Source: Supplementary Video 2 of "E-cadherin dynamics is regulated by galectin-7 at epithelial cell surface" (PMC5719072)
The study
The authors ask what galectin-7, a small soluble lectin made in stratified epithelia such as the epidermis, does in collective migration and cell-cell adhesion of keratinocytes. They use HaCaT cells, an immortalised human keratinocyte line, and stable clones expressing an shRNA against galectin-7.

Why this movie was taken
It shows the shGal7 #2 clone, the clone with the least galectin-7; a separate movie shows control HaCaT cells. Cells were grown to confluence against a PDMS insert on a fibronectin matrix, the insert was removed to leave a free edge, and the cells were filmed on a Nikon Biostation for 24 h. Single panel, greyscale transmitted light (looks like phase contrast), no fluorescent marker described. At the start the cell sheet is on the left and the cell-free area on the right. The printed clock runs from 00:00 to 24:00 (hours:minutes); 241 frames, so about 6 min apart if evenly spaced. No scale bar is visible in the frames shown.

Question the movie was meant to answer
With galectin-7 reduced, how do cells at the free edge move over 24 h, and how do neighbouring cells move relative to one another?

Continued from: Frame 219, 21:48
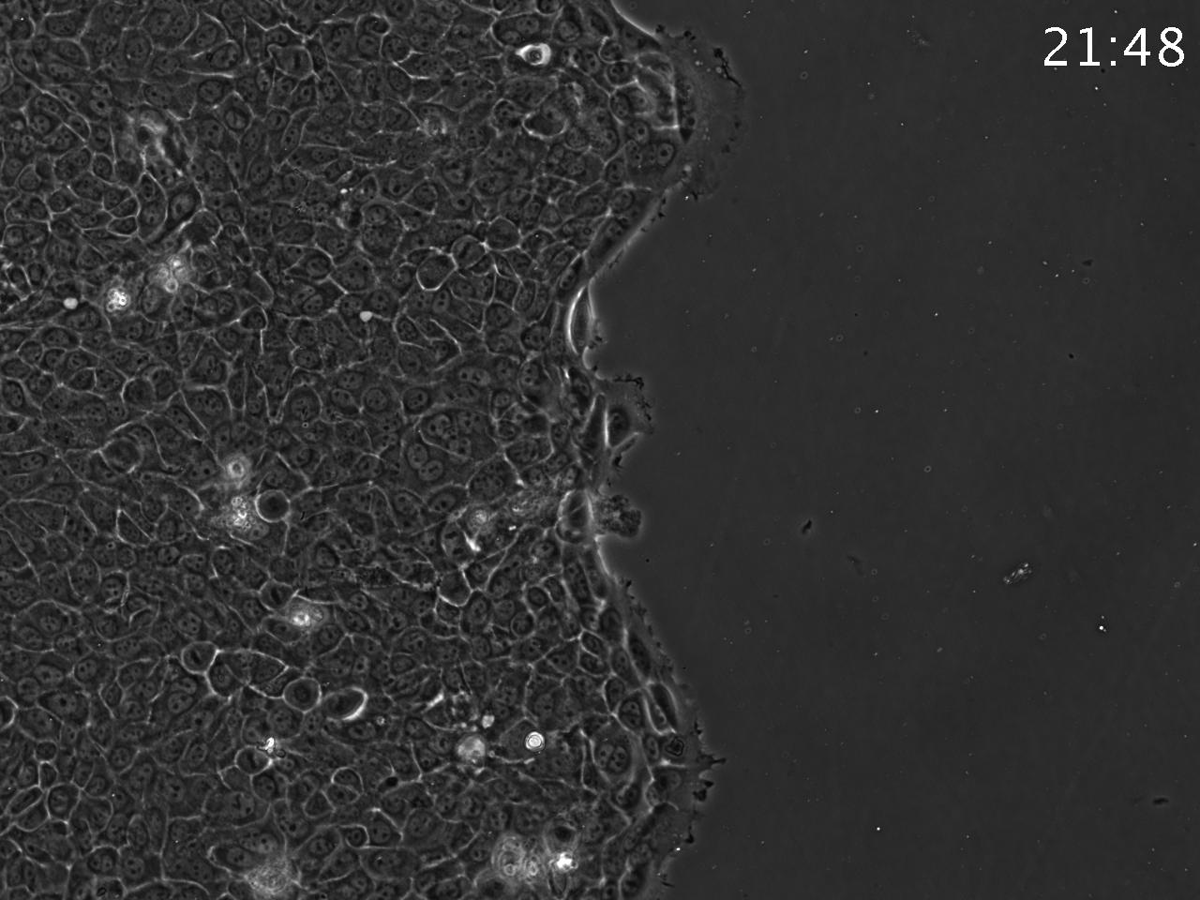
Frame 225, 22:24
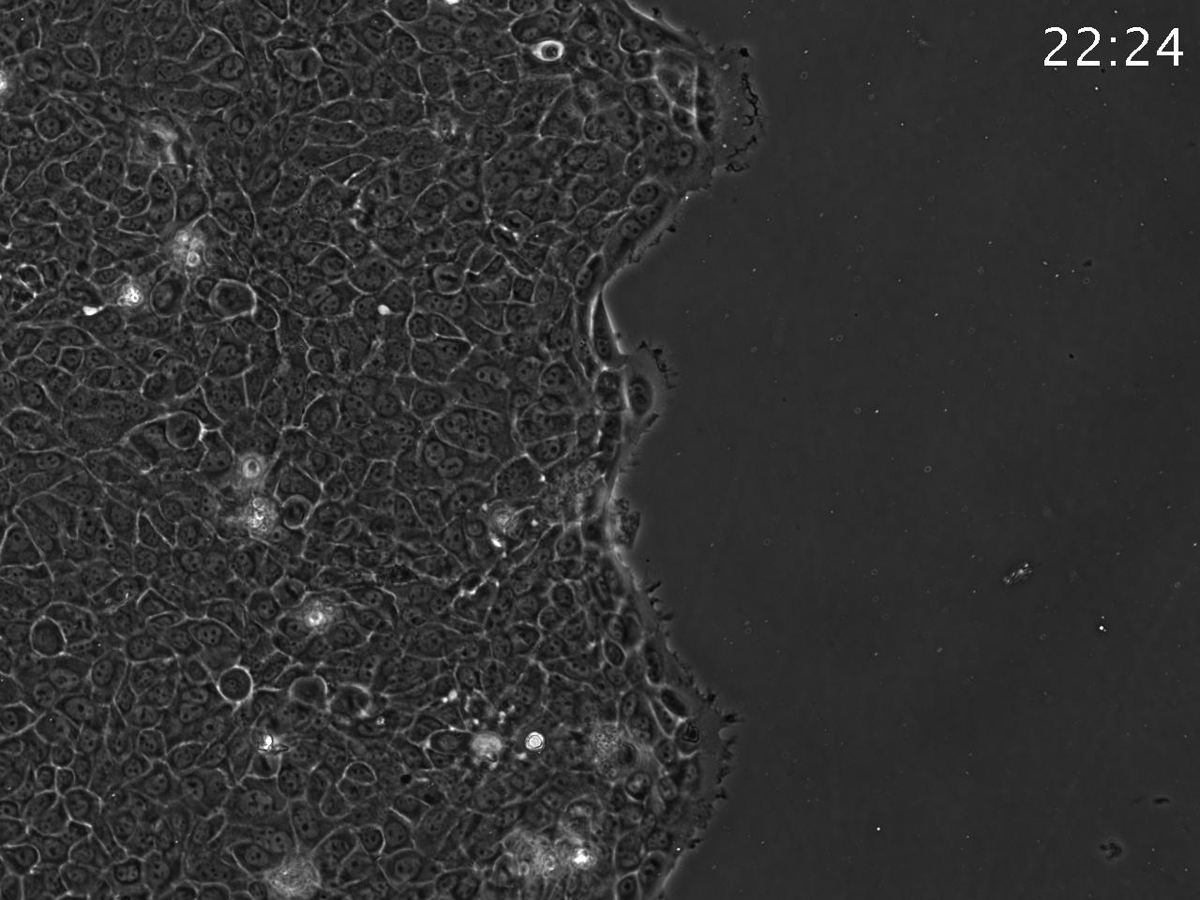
The shGal7 sheet keeps advancing as one connected body while it probably loses a cell near its edge. A large flat cell with two nuclei behind the lower margin rounds from 21:54, is bright and rounded at 22:00, then collapses by 22:18 into a rough, granular patch beside one dark, dense body. No daughters appear, and half an hour is short for mitosis, so death with condensation of its contents is likelier than division. Its neighbours stay joined, and the margin there still advances.

Each stretch of front and most deep landmarks gain roughly half a cell width, whereas two lower bodies stay fixed. One upper deep landmark moves obliquely away from the lower half, reversing its earlier slip, so local flow fluctuates. The granular body caught at the margin is flattened further against it; fusion cannot be judged. The middle leader, now clear of it, slides nearly one cell width along the margin, away from the lower half.

A cell deep in the middle sheet contracts between 21:54 and 22:24, leaving bright seams. Another beside a deep landmark stays round with a dark bar across it, probably a metaphase plate, supporting mitosis.

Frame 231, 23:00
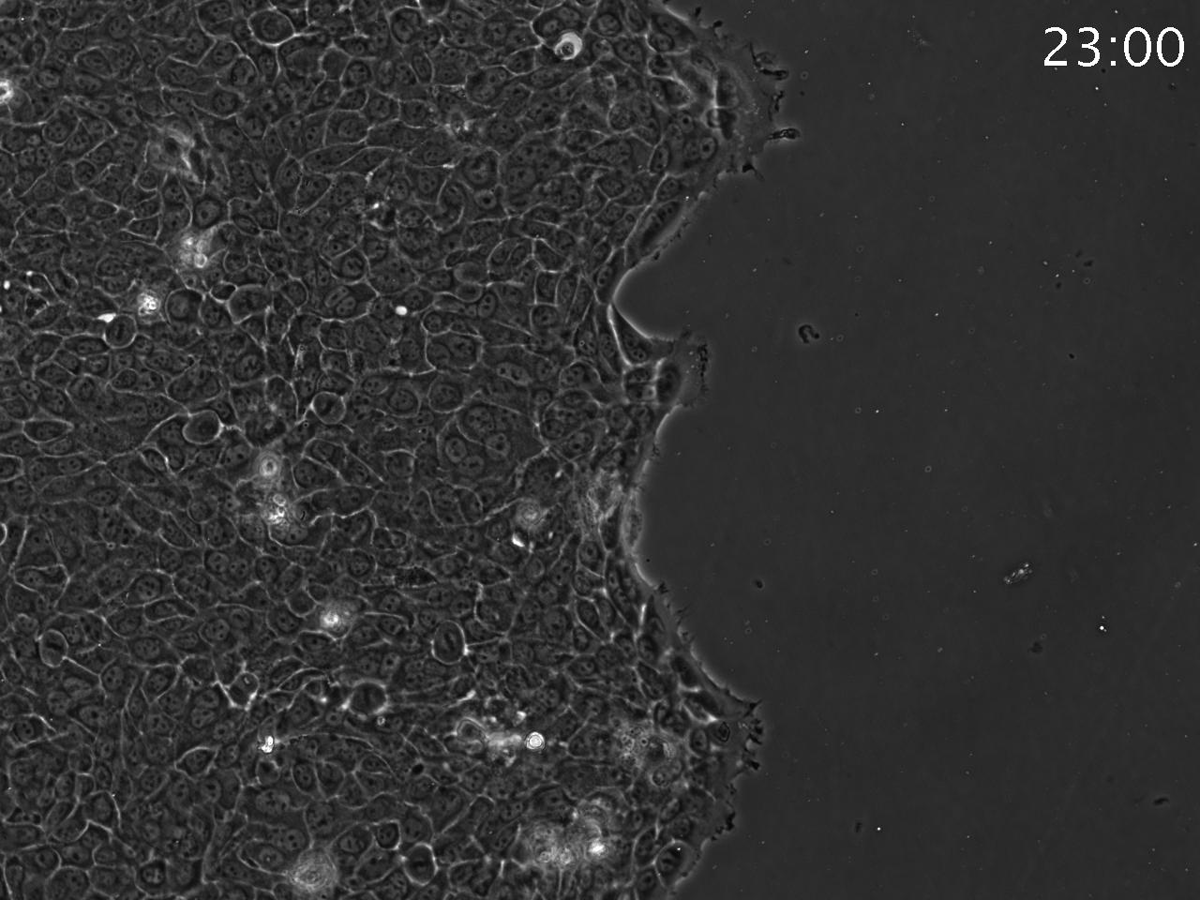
The shGal7 sheet keeps advancing as a connected body, but the smooth arc lags again. Upper leader, middle leader and lower margin each gain about two-thirds of a cell width, the arc's inner corner only about a third. The cell between that corner and the middle leader is drawn into a wedge, suggesting the leader pulls through an intact contact. The granular body flattens into a smooth stretch of margin and can no longer be told apart; incorporation or overgrowth are both possible. Most deep landmarks follow by about half a width.

The cell with the dark bar shows a bright midline at 22:36 and then flattens, confirming mitosis. Another deep in the lower sheet rounds by 22:36 and shows its own bar from 22:42.

The collapsed cell's granular patch travels with its neighbours, so its remains stay attached to the sheet. The mobile lower body smears out as it moves up against the fixed one, and a cell beside it turns abruptly bright-bordered by 23:00, cause unclear.

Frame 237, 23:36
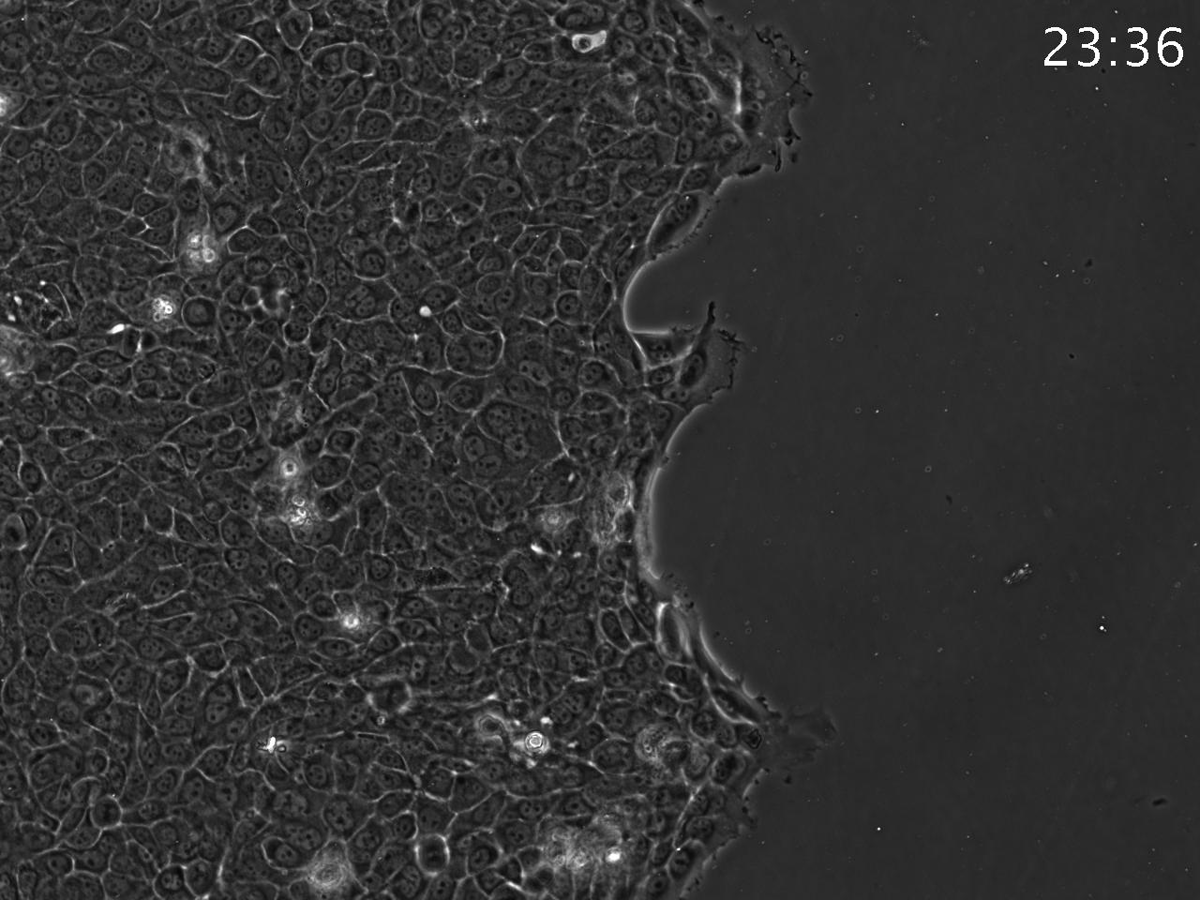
The shGal7 sheet keeps advancing as one connected body, with protrusion now concentrated at its leaders. The middle leader moves its nucleus and front by about two-thirds of a cell width and raises a spike on its flank. The wedge-shaped cell stays attached, while the arc's sharp inner corner opens into a smooth curve, as a margin under tension might. At the lower margin, a thin, broad lamellipodium appears by about 23:24 and reaches over one cell width ahead by 23:36, well beyond the cell bodies. Edge cells just above turn bright and slender, probably stretched or partly retracting. The upper leader gains less.

Most followers drift about half a width, but one upper deep landmark barely moves, so coupling remains uneven.

A round cell in the lower middle sheet shows a bright midline around 23:24, then flattens, probably completing division. The cell beside the fixed body keeps its bright ring throughout, so that change lasts; division, death or a contracted cell riding on the sheet remain possible. Another cell contracts deep in the upper sheet from 23:24, cause unclear.

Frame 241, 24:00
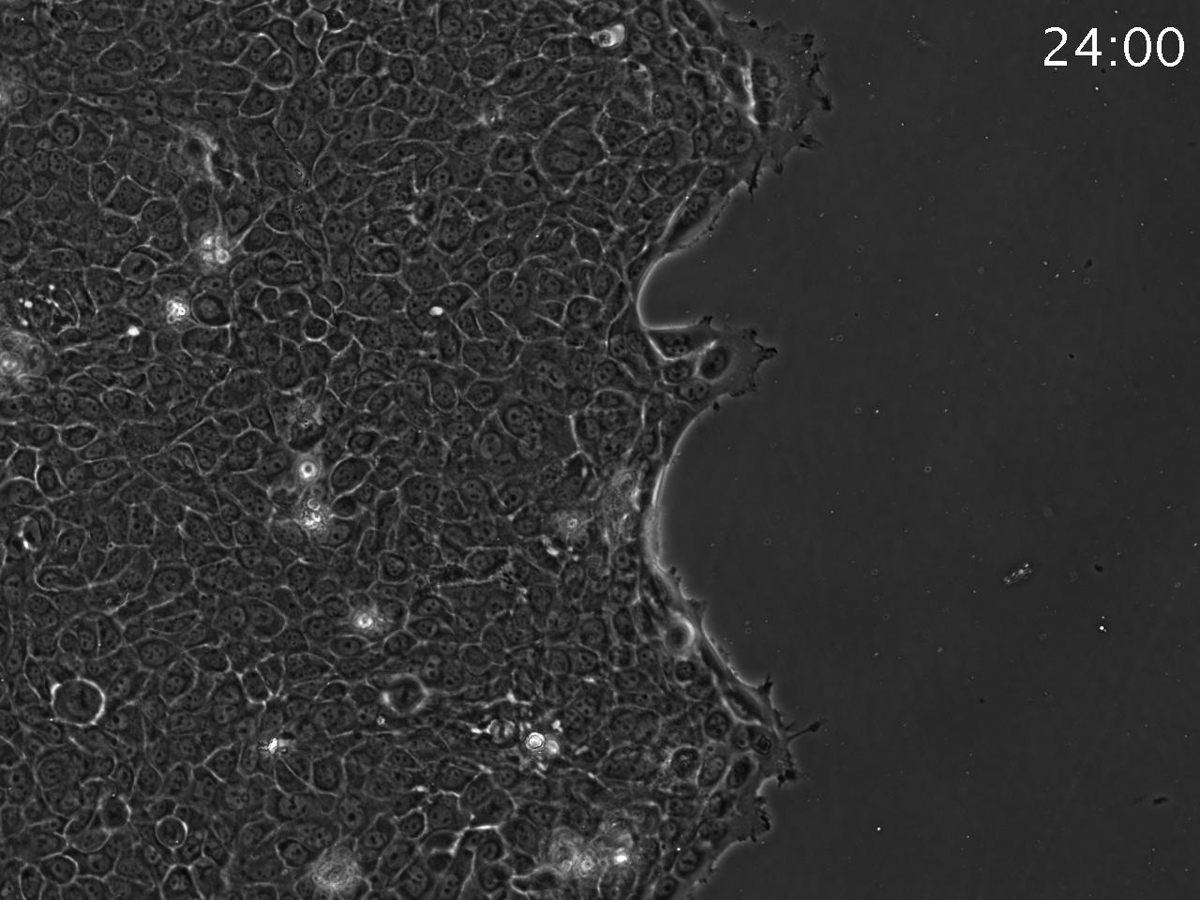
The shGal7 sheet ends the movie still moving as one connected body. The middle leader's front gains about one cell width and its nucleus about half, while its flank spike has gone. The upper leader gains somewhat less and the arcs less still. Most deep landmarks follow by a third to two-thirds of a width, and the two lower bodies stay fixed. The broad lower lamellipodium narrows by 23:42 and is mostly withdrawn by 23:54, so it was a brief probe that probably failed to hold its adhesions. Just above it, a slender edge cell rounds up, perhaps entering mitosis.

A round cell in the lower sheet cleaves around 23:42, leaving a bright seam, probably between daughters. A large cell deep there rounds abruptly by 23:48 and stays round, cause unclear. The mobile body's bright material now lies on the edgeward side of the fixed body, so the sheet has carried it past. The bright-ringed cell there loses its ring by 23:54, and strands flare in its place by 24:00.

Over 24 h, low galectin-7 has not prevented cohesive but scalloped advance, with uneven follower drift and transient contact loosening. Whether neighbours slide more than normal needs cell tracking and the control.

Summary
Keratinocytes released from a barrier advance as an epithelial sheet. Known mechanisms are lamellipodial traction on fibronectin, follower crawling and tension passed through cadherin and desmosomal junctions. Galectin-7 binds E-cadherin and favours its retention at the membrane (PMC8609017), so it may tune that coupling. This galectin-7-depleted sheet started nearly straight and crept at under 0.2 cell widths per hour until about 06:00. Leaders emerged by 05:30 and followers drifted with the edge by 08:30. Speed rose gradually to about 0.6–0.9 widths per hour by 14:00 and stayed there, ending twelve to thirteen widths ahead with a scalloped margin. Inside, borders stayed largely continuous despite many divisions, brief contact loosening and several cells that rounded, turned refractile and became granular bodies (05:30, 16:06, 20:00, 22:18).

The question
With galectin-7 reduced, free-edge cells advanced collectively but slowly and unevenly, and I saw none escape. The control sheet, also lagging until about 06:00, then reached about 0.7 widths per hour within two hours and ended eighteen to nineteen widths ahead.

Neighbours moved relative to one another by only about a quarter of a cell width per two hours in both movies, and at most 4% of tracked pairs changed spacing by over half a width. The difference is in coordination early on: from 07:00 to 09:00 neighbour slippage was about 40% of the distance travelled here against 14% in the control, and cell directions were less aligned. After 19:00 the two were alike. So depletion goes with slower, later coordination rather than free neighbour sliding. This is one movie each, rounded cells often escape tracking, and slower travel alone raises relative slippage. The same clones closed wounds faster than control under serum starvation (PMC8609017), so conditions matter.

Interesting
Followers may drive part of the advance. Between 11:30 and 14:30, and again around 18:00–20:00, cells several rows back moved slightly faster than those near the edge. In other epithelia, followers raise traction behind future leaders before these appear (PMC6110746). Traction maps with myosin inhibited in followers would test this.

One middle cell led from about 05:30 to 24:00 without dividing. It slid five to six cell widths along the margin, while two deep landmarks slipped the other way, and it turned aside after touching a granular body at about 20:24. Stable leader identity is therefore visible, and the margin can shear past the interior. Live actin and myosin imaging, and laser cuts in the flanking arcs, would show what holds it in the lead.

Some rounding was prolonged: one cell stayed round for over four hours before dividing, against about an hour for another, and a binucleate cell collapsed within half an hour of rounding. Mitotic delay or failed cytokinesis is possible, but HaCaT cells are aneuploid and the control also carries bright granular bodies, so any link to galectin-7 is a guess. Histone reporters in control, depleted and rescued cells would test it.

